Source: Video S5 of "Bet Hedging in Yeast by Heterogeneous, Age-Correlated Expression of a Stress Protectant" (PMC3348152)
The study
The authors grow genetically identical Saccharomyces cerevisiae cells at low density in liquid medium on glass-bottomed, concanavalin A-coated 96-well plates, and use time-lapse microscopy to follow growth, protein level and stress outcome of many separate microcolonies.

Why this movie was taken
It is a second example field from the heat-shock assay (Video S4 is the first). Cells carry Tsl1-GFP, a GFP fusion at the endogenous TSL1 locus; Tsl1 is a subunit of the trehalose-synthesis complex. Left panel: bright-field. Right panel: GFP fluorescence of the same field, brighter where there is more Tsl1-GFP. Cells were grown for 5 h at 30°C, heat shocked (70 min at 60°C, plate taken off the microscope, so positions may shift slightly), then filmed for another 13 h. 10x objective; the assay takes about one image per hour. No clock or scale bar is visible in the frames checked; the frame at which the heat shock falls is not stated.

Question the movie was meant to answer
How do growth and Tsl1-GFP fluorescence of individual cells and microcolonies compare before and after heat shock, and is there any relation between them?

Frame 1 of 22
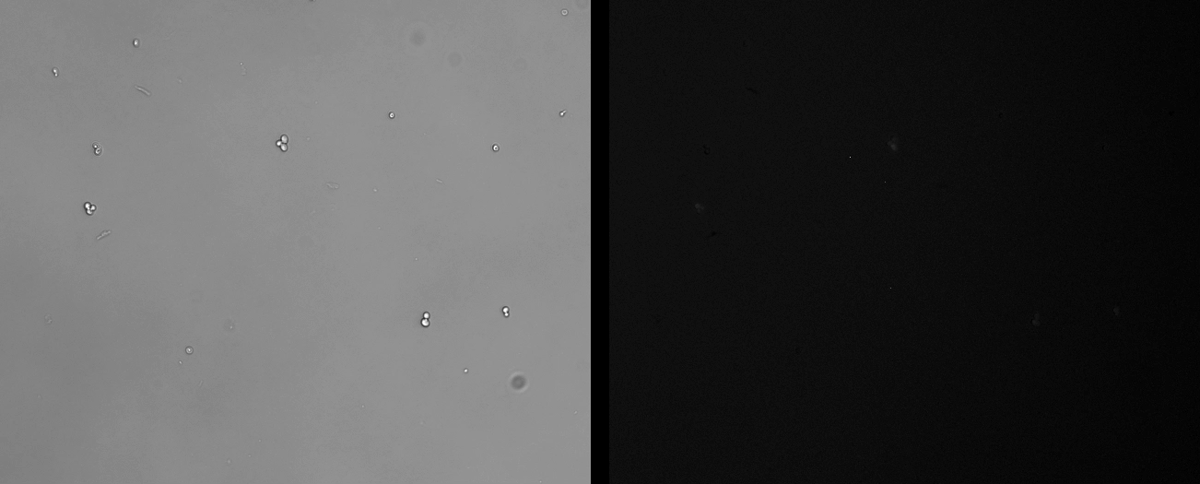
Each budding yeast cell here can found its own microcolony: it grows by pushing out a bud, and concanavalin A holds mother and daughters together, so each clone's growth can be read separately. Tsl1, tagged with GFP, is a regulatory subunit of the complex that makes trehalose from UDP-glucose and glucose-6-phosphate. In other work, trehalose helps protect proteins and membranes from heat, and TSL1 is kept low by growth-promoting PKA signalling and induced by Msn2/4 under stress or slow growth (PMC6241136). The experiment asks whether a cell's growth and Tsl1 level before 60°C relate to what it does afterwards.

The population is probably at the start of the 30°C growth period, since its four clear founders are still small: two clusters of three cells, a large mother–daughter pair and a cell with a small bud. They are at different division stages, although one image cannot give their growth rates. About eight smaller single or paired bodies are scattered between them, and I would not yet call these founders, because they could be small, dead or dormant cells, or not yeast. Tsl1-GFP is barely above background in the four groups and undetectable in most of the small bodies. That fits low basal expression, but autofluorescence and the greater cell mass of clusters could explain such faint differences, so I would not rank the cells yet.

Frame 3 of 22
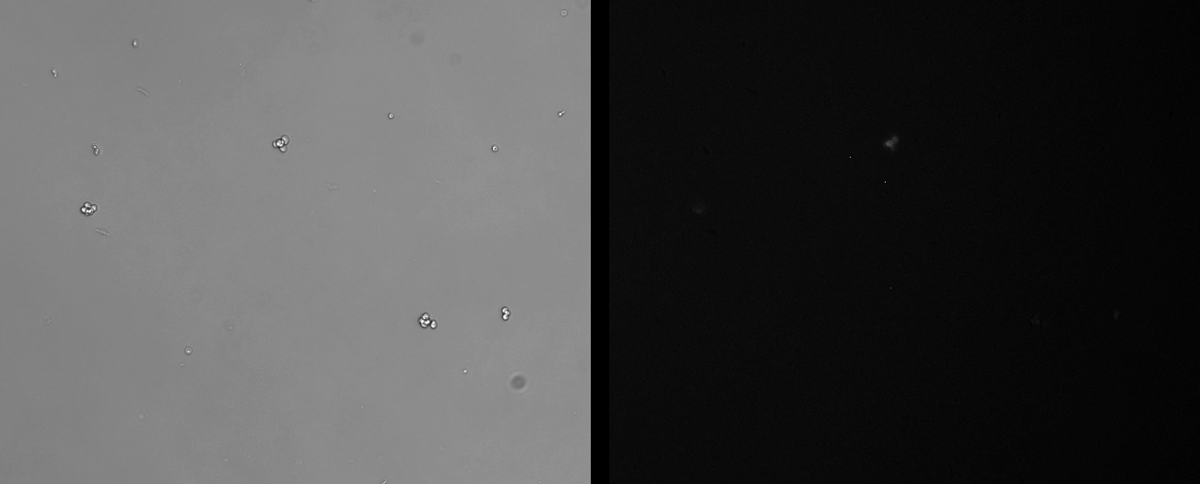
The microcolonies have begun to separate in both growth and Tsl1. Over about two hours, if images are hourly, the large mother-daughter pair buds into a compact group of roughly five cells, while the three-cell cluster in the close-up mainly enlarges its smallest member and then adds about one new cell or bud. This slower cluster is the one that gains Tsl1-GFP: its total signal rises about fourfold, with the enlarged member among its brightest cells, whereas the fast group stays near background despite having similar or greater mass. Cell mass alone therefore no longer explains the difference I hesitated over earlier.

A fourfold rise in total signal means the cluster is making Tsl1, not merely keeping old protein because it divides slowly. In other work, slower-growing cells have lower cAMP, and Msn2, which PKA restrains, is needed for cell-to-cell variation in Tsl1 (PMC6241136); neither cAMP nor Msn2 is measured here. One pair of clones is only a hint.

The small bodies neither bud nor glow, so some may be dead, dormant or not yeast. Absence of growth alone does not predict high Tsl1.

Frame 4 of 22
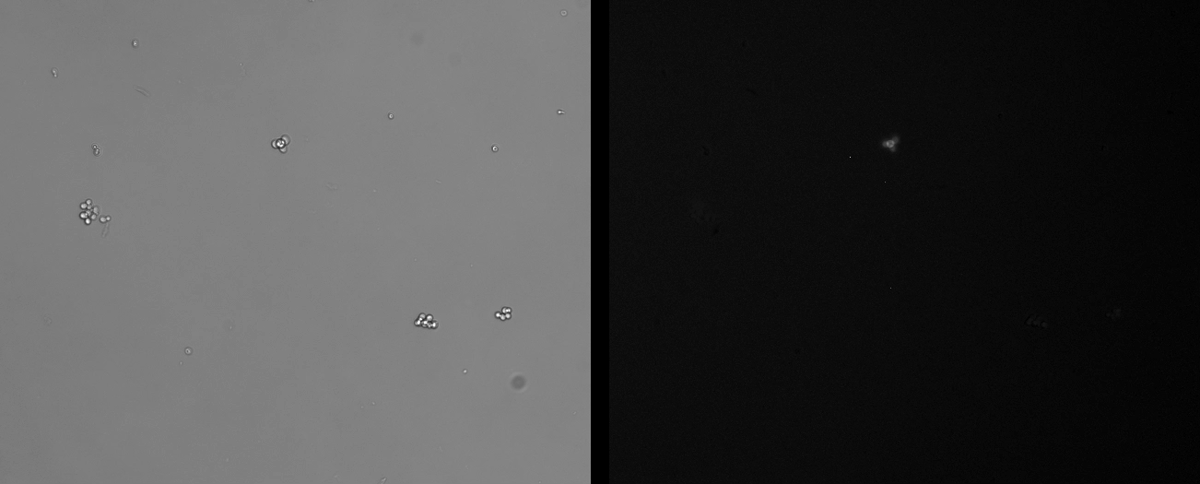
Three microcolonies are dividing at a pace expected of well-fed yeast, while the Tsl1-rich clone barely enlarges, so the inverse pattern now rests on four clones instead of one pair. The close-up colonies go from roughly five or six cells to about eight, and from three to five or six. The fast clone near the opposite edge spreads from about five visible cells to roughly ten, including a budded cell just outside the main group. That is quick for one hour, so some cells were probably stacked or still small buds before.

All three stay close to background in Tsl1-GFP. The bright clone adds no clear new cell and covers only about a tenth more area, yet its total Tsl1-GFP roughly doubles, most strongly in the cell lying on top of the cluster. It is therefore accumulating new Tsl1 into little new volume. Whether slow growth raises Tsl1, or both reflect a shared stress-like state, cannot be separated here.

Such continued budding suggests that the heat shock has not yet happened. The small bodies remain inert and dark.

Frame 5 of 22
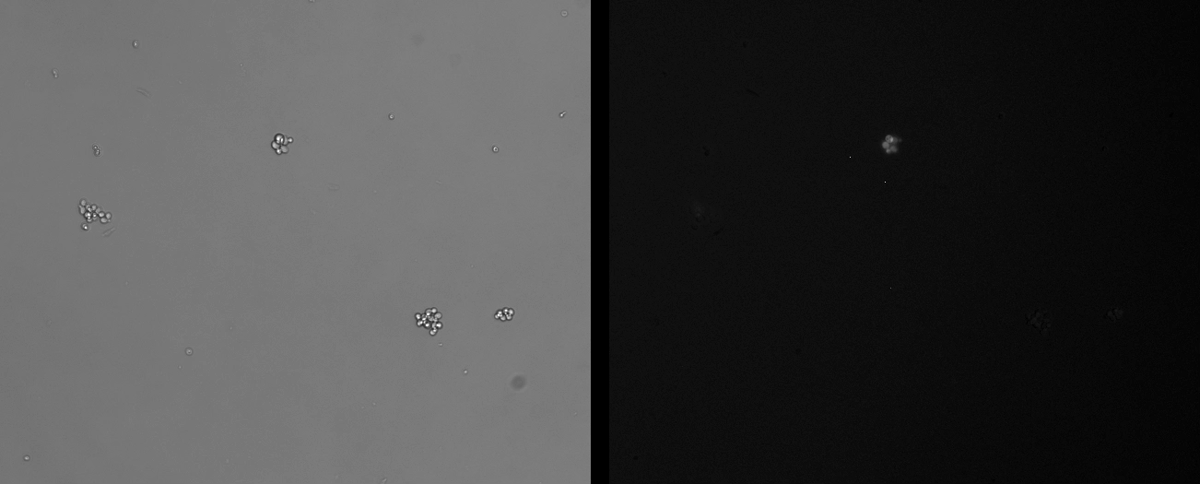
The Tsl1-rich clone is now visibly growing while it keeps making Tsl1: its compact clump of about four visible cells opens into roughly six or seven, including a small bud or cell at the edge. Some of that growth may have been hidden before by stacked or defocused cells. Its total Tsl1-GFP rises by more than half in this interval, while its area grows by about a quarter, and it is more than ten times its level in the first image, which had the same fluorescence background. Synthesis is therefore outpacing dilution, so slow dilution alone does not explain the high level; sharper focus could account for some of the peak brightness.

The larger close-up colony goes from about eight cells to thirteen or fourteen, close to a fast budding cycle if images are hourly. Its smaller neighbour reaches only about seven, yet both stay near background in Tsl1-GFP. Growth over one interval therefore does not predict Tsl1; the bright clone probably entered a stress-like state around the start of imaging and is still expressing it, which is a guess. Continued budding still fits the period before heat shock.

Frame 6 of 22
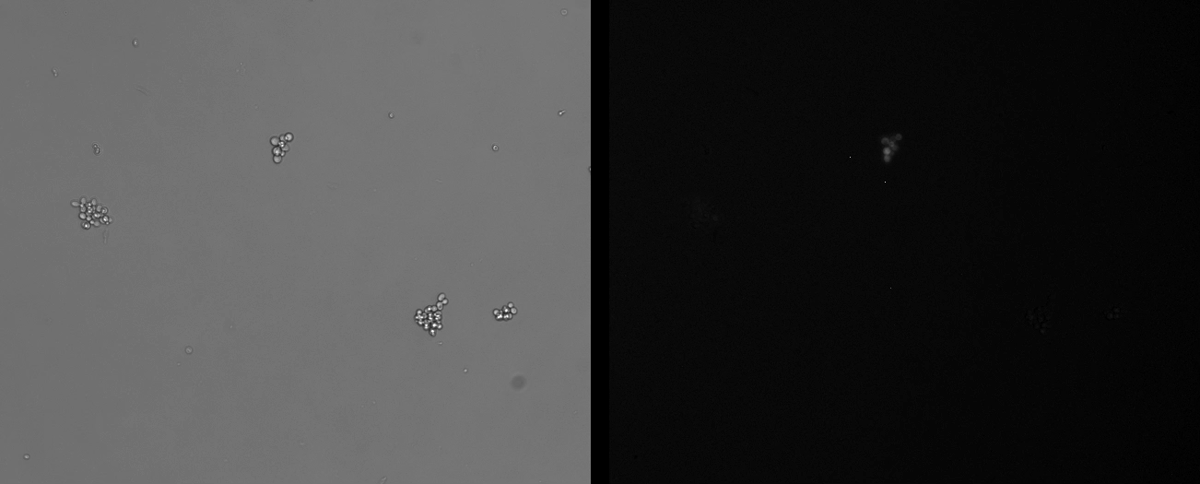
All three low-Tsl1 clones keep budding as well-fed colonies with Tsl1 near background. The colony at the far edge fills out from roughly fourteen visible cells to nearly twenty, and the larger of the neighbouring pair pushes a short arm of cells out from its compact mass. The smaller neighbour also adds two or three cells, reaching nine or ten, so it is not lagging; it simply began from a single budded cell. Its faint Tsl1-GFP is at best slightly above the larger colony's, a difference too small to rank.

The Tsl1-rich clone loosens, rearranges and gains area, with about eight visible cells, some looking larger. It remains by far the brightest, but unevenly so: two adjoining large cells at one end outshine their siblings. Shared ancestry therefore does not fully fix Tsl1 level, although overlap and focus contribute. The clone's slight overall dimming could be unstacking, focus or dilution, because the fluorescence background also darkens.

Continued growth and attached, undamaged-looking cells suggest the plate has not yet been heat shocked, though the five-hour mark should be close.

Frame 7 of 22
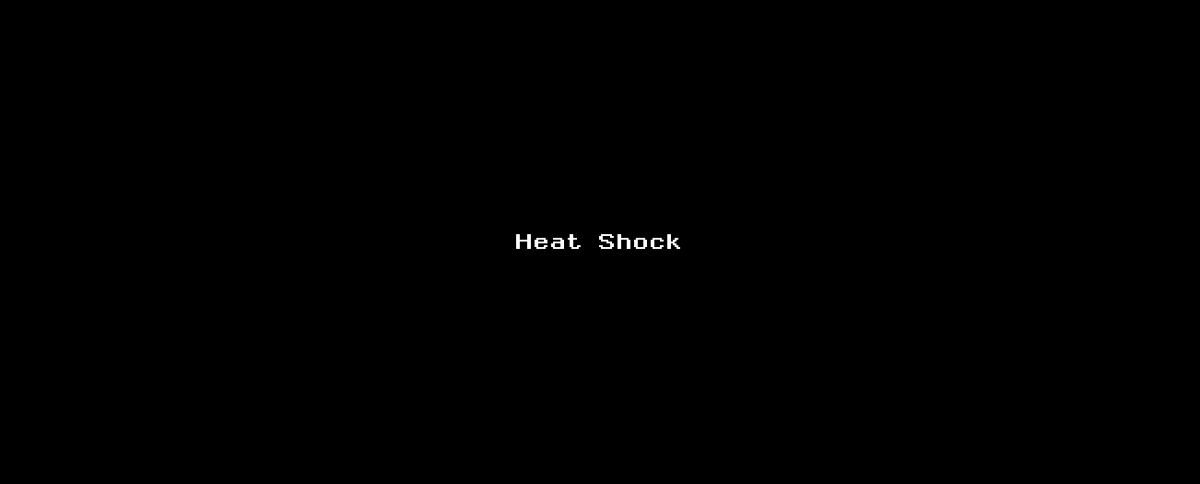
The cells now go through 70 minutes at 60°C, unseen: the plate is off the microscope and the title card stands in for the shock, so neither death nor survival can be read here. The card does confirm that all six earlier images precede heating, matching 5 h at one per hour. The Tsl1-rich clone therefore acquired its signal without this heat shock.

In other work, heat this severe unfolds and aggregates proteins and damages membranes, and probably leaves cells little capacity to make new protection. What each cell already holds, such as trehalose and chaperones like Hsp104, should then matter most. Tsl1-GFP reports one synthesis subunit, not trehalose itself, and could simply mark a broader stress-ready state.

The clones enter with a clear contrast. Over the six images the Tsl1-rich clone, now about eight visible cells, only doubled its area, whereas the three low-Tsl1 colonies grew roughly four- to sixfold, the smallest of them as fast in proportion as the one at the far edge. Renewed budding afterwards will be the test of survival.

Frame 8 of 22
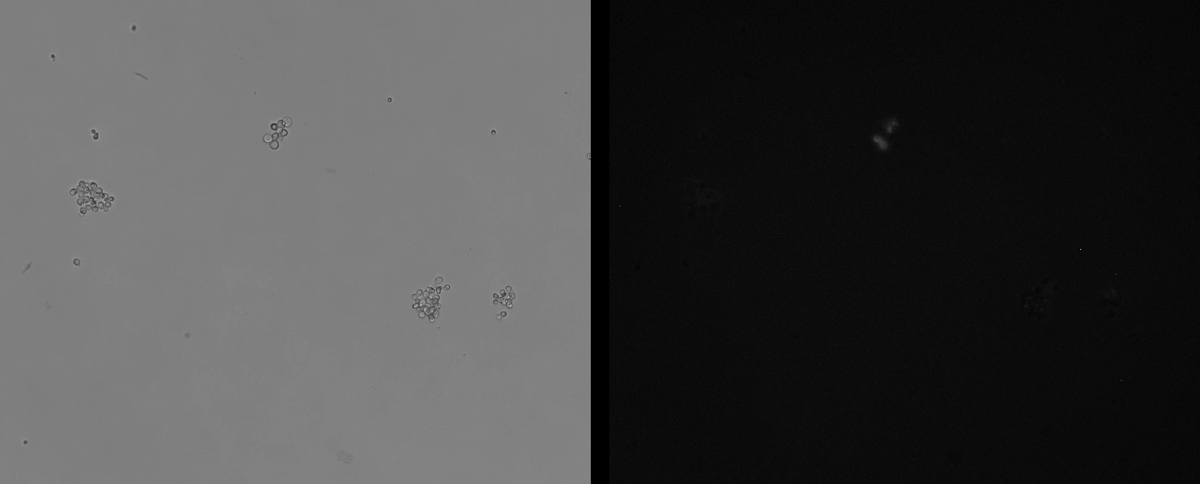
The four microcolonies have come through 60°C physically intact, but intact cells are not necessarily alive. In the close-up, the larger fast clone remains attached as roughly two dozen visible cells, some dark and irregular, others pale and round. That mixture could reflect heat damage, though stacking and focus alter bright-field contrast too. The clone has more visible cells than before the shock, probably because budding continued until the heat stopped it, helped by some unstacking; this is not evidence of recovery.

Tsl1-GFP persists in only part of the bright clone: two small groups of cells glow, while siblings between and beside them are dim. This sharpens the earlier within-clone difference, although some cells could have lost signal during heating. GFP itself tolerates such temperatures well, so its fluorescence shows retained reporter, not working Tsl1 or a living cell. The three low-Tsl1 clones remain near background, with no obvious rapid induction. Only renewed budding will separate survivors from corpses.

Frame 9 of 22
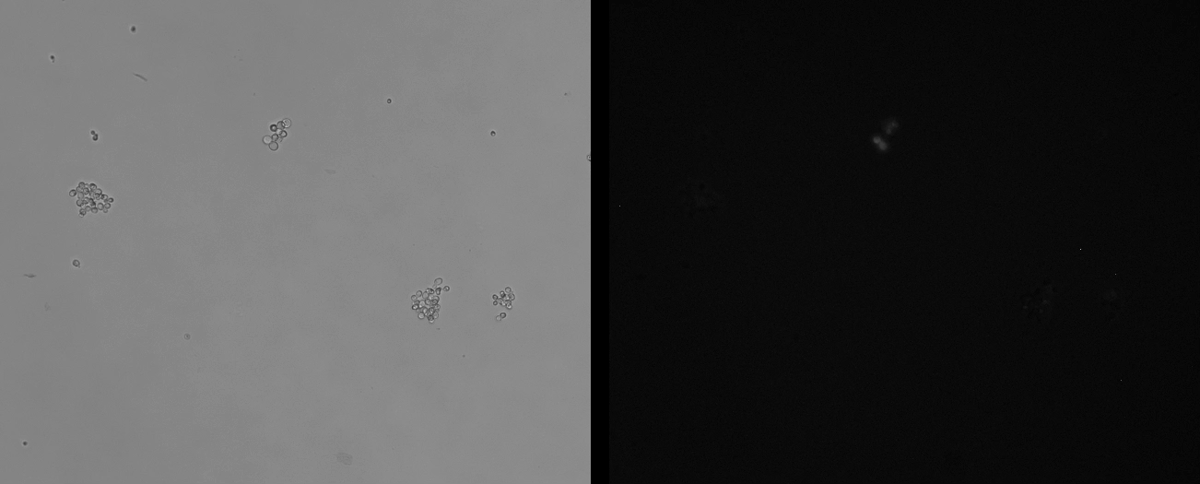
Growth has stopped in all four microcolonies. In the close-up, the larger fast clone keeps nearly the same outline and cell arrangement, down to the pale oval cell at its tip, and its smaller neighbour and the nearby pair of cells add no visible bud. Before heating, the fast clones gained several cells over an interval like this, so about an hour without growth shows that the shock halted budding even where growth had been quickest.

The Tsl1-rich clone is equally still, so its high Tsl1 has bought no immediate return to division. A living cell would probably first have to refold or clear aggregated protein, repair its membranes and restart translation, and it would look just like a dead one at this stage.

Tsl1-GFP stays in the same two groups of cells, with no clear gain, and the other clones remain near background. Retained signal without growth fits a stable reporter that is not being diluted, and says nothing about viability.

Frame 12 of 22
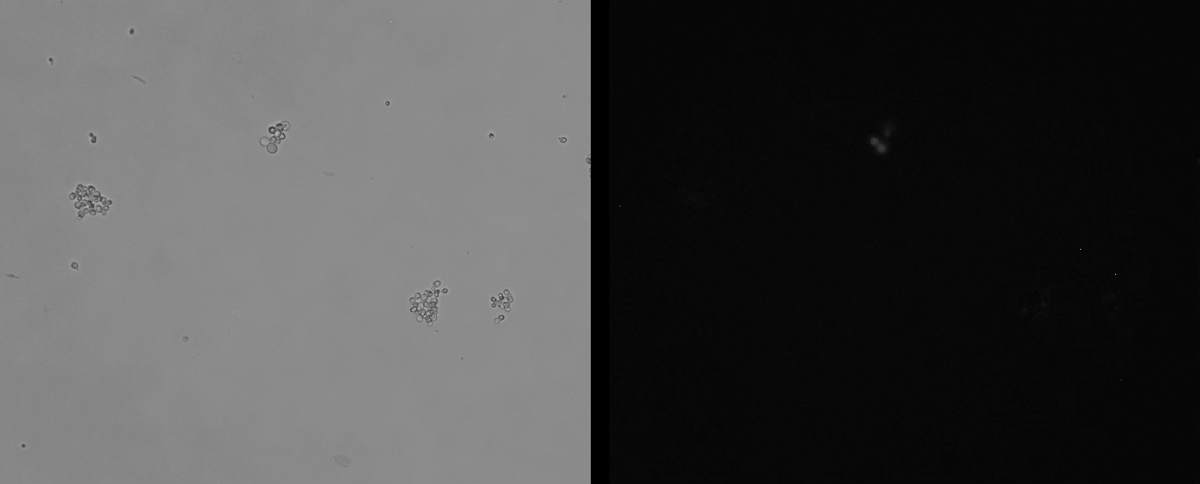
The heat-shocked clones remain arrested for about three more hours, long enough for the fast colonies to have budded repeatedly before the shock. All three low-Tsl1 colonies keep nearly the same cells and outlines, which makes death or deep damage more likely than a brief pause, although late recovery is still possible. Most of their cells sit at or below the fluorescence of the medium. A few faint spots have appeared in the larger close-up clone, too weak and local for Tsl1 induction and probably autofluorescent material in damaged cells.

The Tsl1-rich clone adds no bud either, but its cells are diverging. In the two images before this one, the adjoining pair at one end brightens by about two-thirds over its level just after heating, while the siblings at the other end do not gain. The present image is dimmer overall, yet the pair still stands about two and a half times above a bright sibling, compared with about one and a half times at first. The pair has probably resumed making Tsl1, which would need working transcription and translation, while the siblings may be leaking or losing the fusion protein; a focus change could contribute. If any cells restart, that pair is my guess, but brightness alone does not show they are alive.

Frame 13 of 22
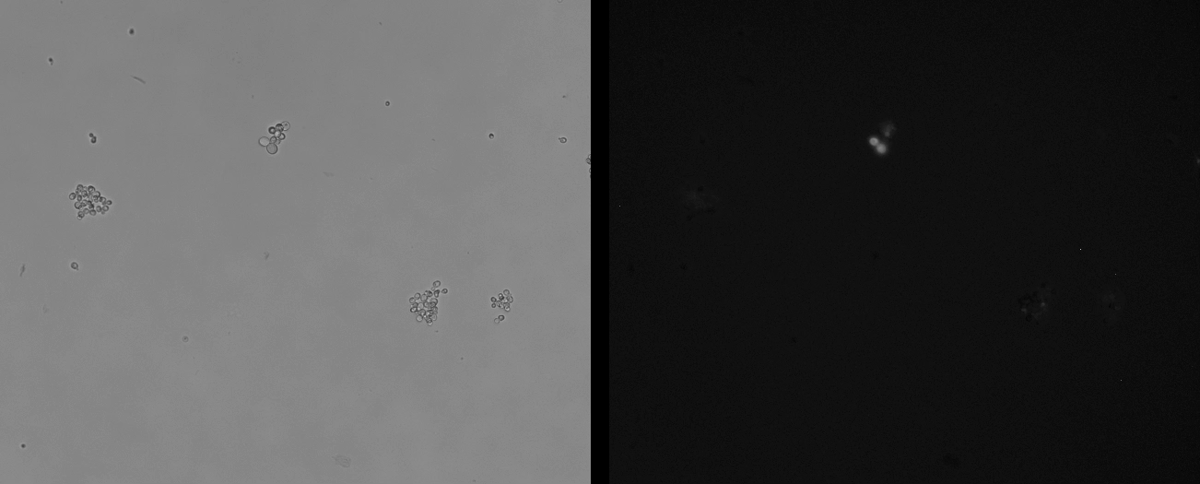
The Tsl1-rich pair shows the first growth after the shock: in the close-up, the outer cell has become wider and more oval, and its partner is fuller, about a fifth wider than in the first hours after heating. Neither has a distinct bud. Both are large, smooth and pale, whereas several siblings are small, dark or irregular and look unchanged. The pair has probably restored enough membrane function and translation to resume growth in size, which would normally precede budding. The change is small, however, and passive swelling of a damaged cell or a slight focus shift could mimic it.

Tsl1-GFP is also higher in this pair. The whole fluorescence background rises in this image, but against the image three hours earlier with the same background the pair is nearly half again as bright, and its contrast with the weak siblings is the largest so far. A rise in concentration while the cells enlarge fits new Tsl1 synthesis better than retained protein, although focus could add to it.

The three low-Tsl1 colonies keep the same cells and outlines, with no comparable enlargement or Tsl1 induction. That makes their recovery less likely, without proving death.

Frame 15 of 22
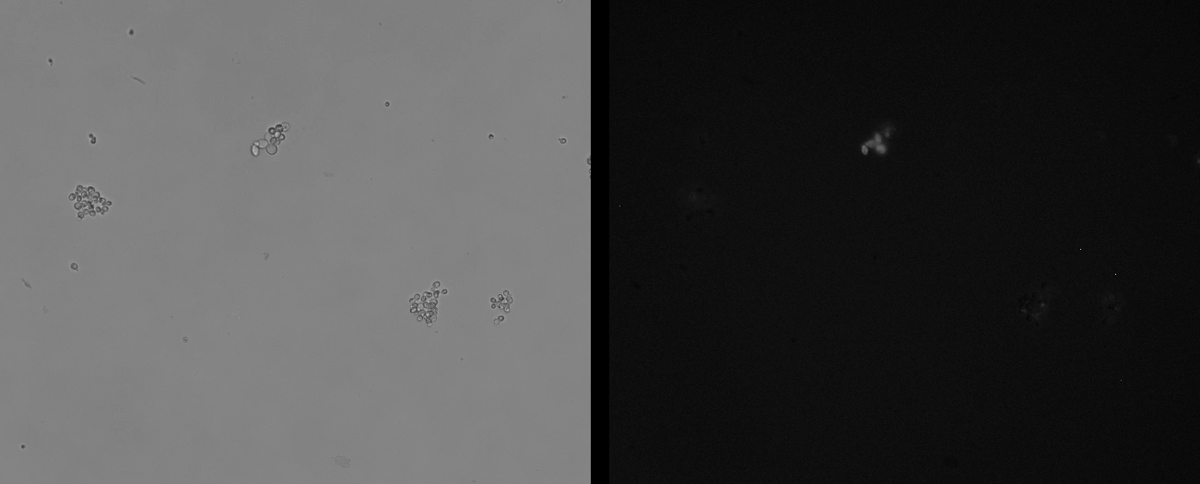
The Tsl1-rich clone has survivors: the outer cell of its bright pair, the one that looked wider earlier, first puts out a small bud, which within about an hour enlarges into an elongated daughter. Passive swelling cannot do this, because budding needs polarised secretion, wall synthesis and new protein, so the enlargement I hesitated over was probably real regrowth. The bud appeared roughly six hours after heating, a lag probably spent on refolding and repair, and then grew quickly.

The bud carries Tsl1-GFP from its first appearance, as expected if it shares its mother's cytoplasm. The mother dims by nearly half, more than her unbudded partner, consistent with dilution into new volume. A second elongated, Tsl1-positive body appears between the pair and the siblings, probably another bud, but its parent is unclear. The clone's total Tsl1-GFP is also well above its level four hours earlier at the same background, so the survivors are making Tsl1 as well as sharing it out.

The small, dark siblings and all three low-Tsl1 colonies do not bud. In the larger close-up colony, at least two swollen pale cells abruptly become smaller and darker, probably collapsing as dead cells lose their contents. Regrowth thus begins in the cells richest in Tsl1, which is association, not proof that Tsl1 protected them.

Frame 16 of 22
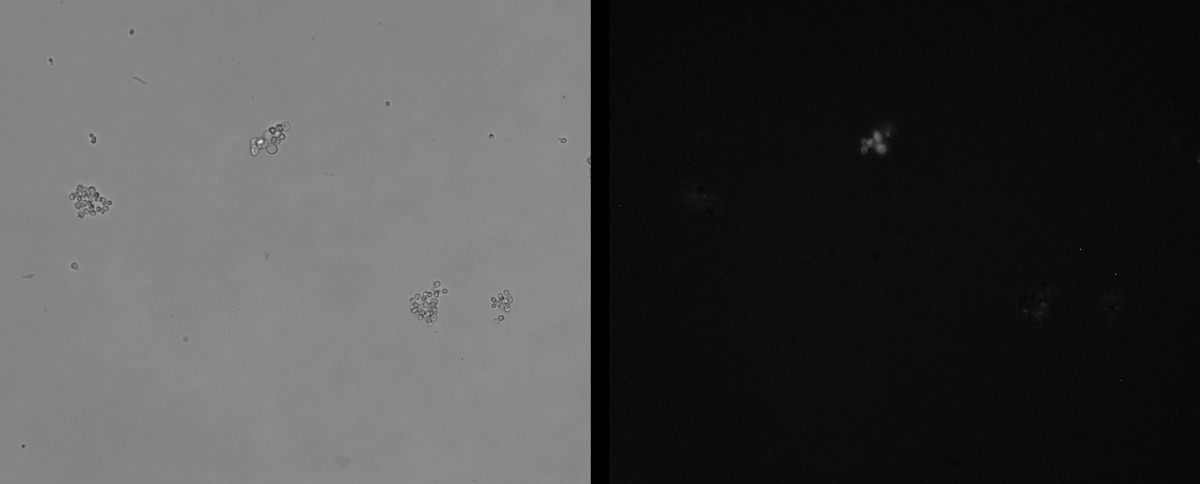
The Tsl1-rich survivors keep growing, while the rest of the population stays arrested. At the outer end of their clone, the elongated daughter now looks like two rounded bodies, each with Tsl1-GFP, and a further bright body lies over their mother. The daughter has probably budded in turn, or is rounding up beside a new bud from its mother; the cells are too small here to assign parents. A second generation would mean that the repaired cell cycle is running again, not just finishing one bud.

Tsl1 is shared unevenly among the new cells. The small outer bodies are dim, as expected if inherited protein is spread into new volume, although their small size also lowers the signal. The other new body, between the pair and the siblings, has grown into a large oval that is about as bright as the unbudded member of the pair. Dilution alone would not give a new cell that signal, so it is probably receiving newly made Tsl1.

In the close-up, both low-Tsl1 colonies keep the same cells, including the pale cell below the smaller one. About eight hours after the shock, with growth resumed nearby in the same medium, their arrest points more strongly to death. Faint grains in the larger one are brighter than just after heating, but they are confined to a few spots without growth, so autofluorescence of damaged cells is more likely than Tsl1 induction.

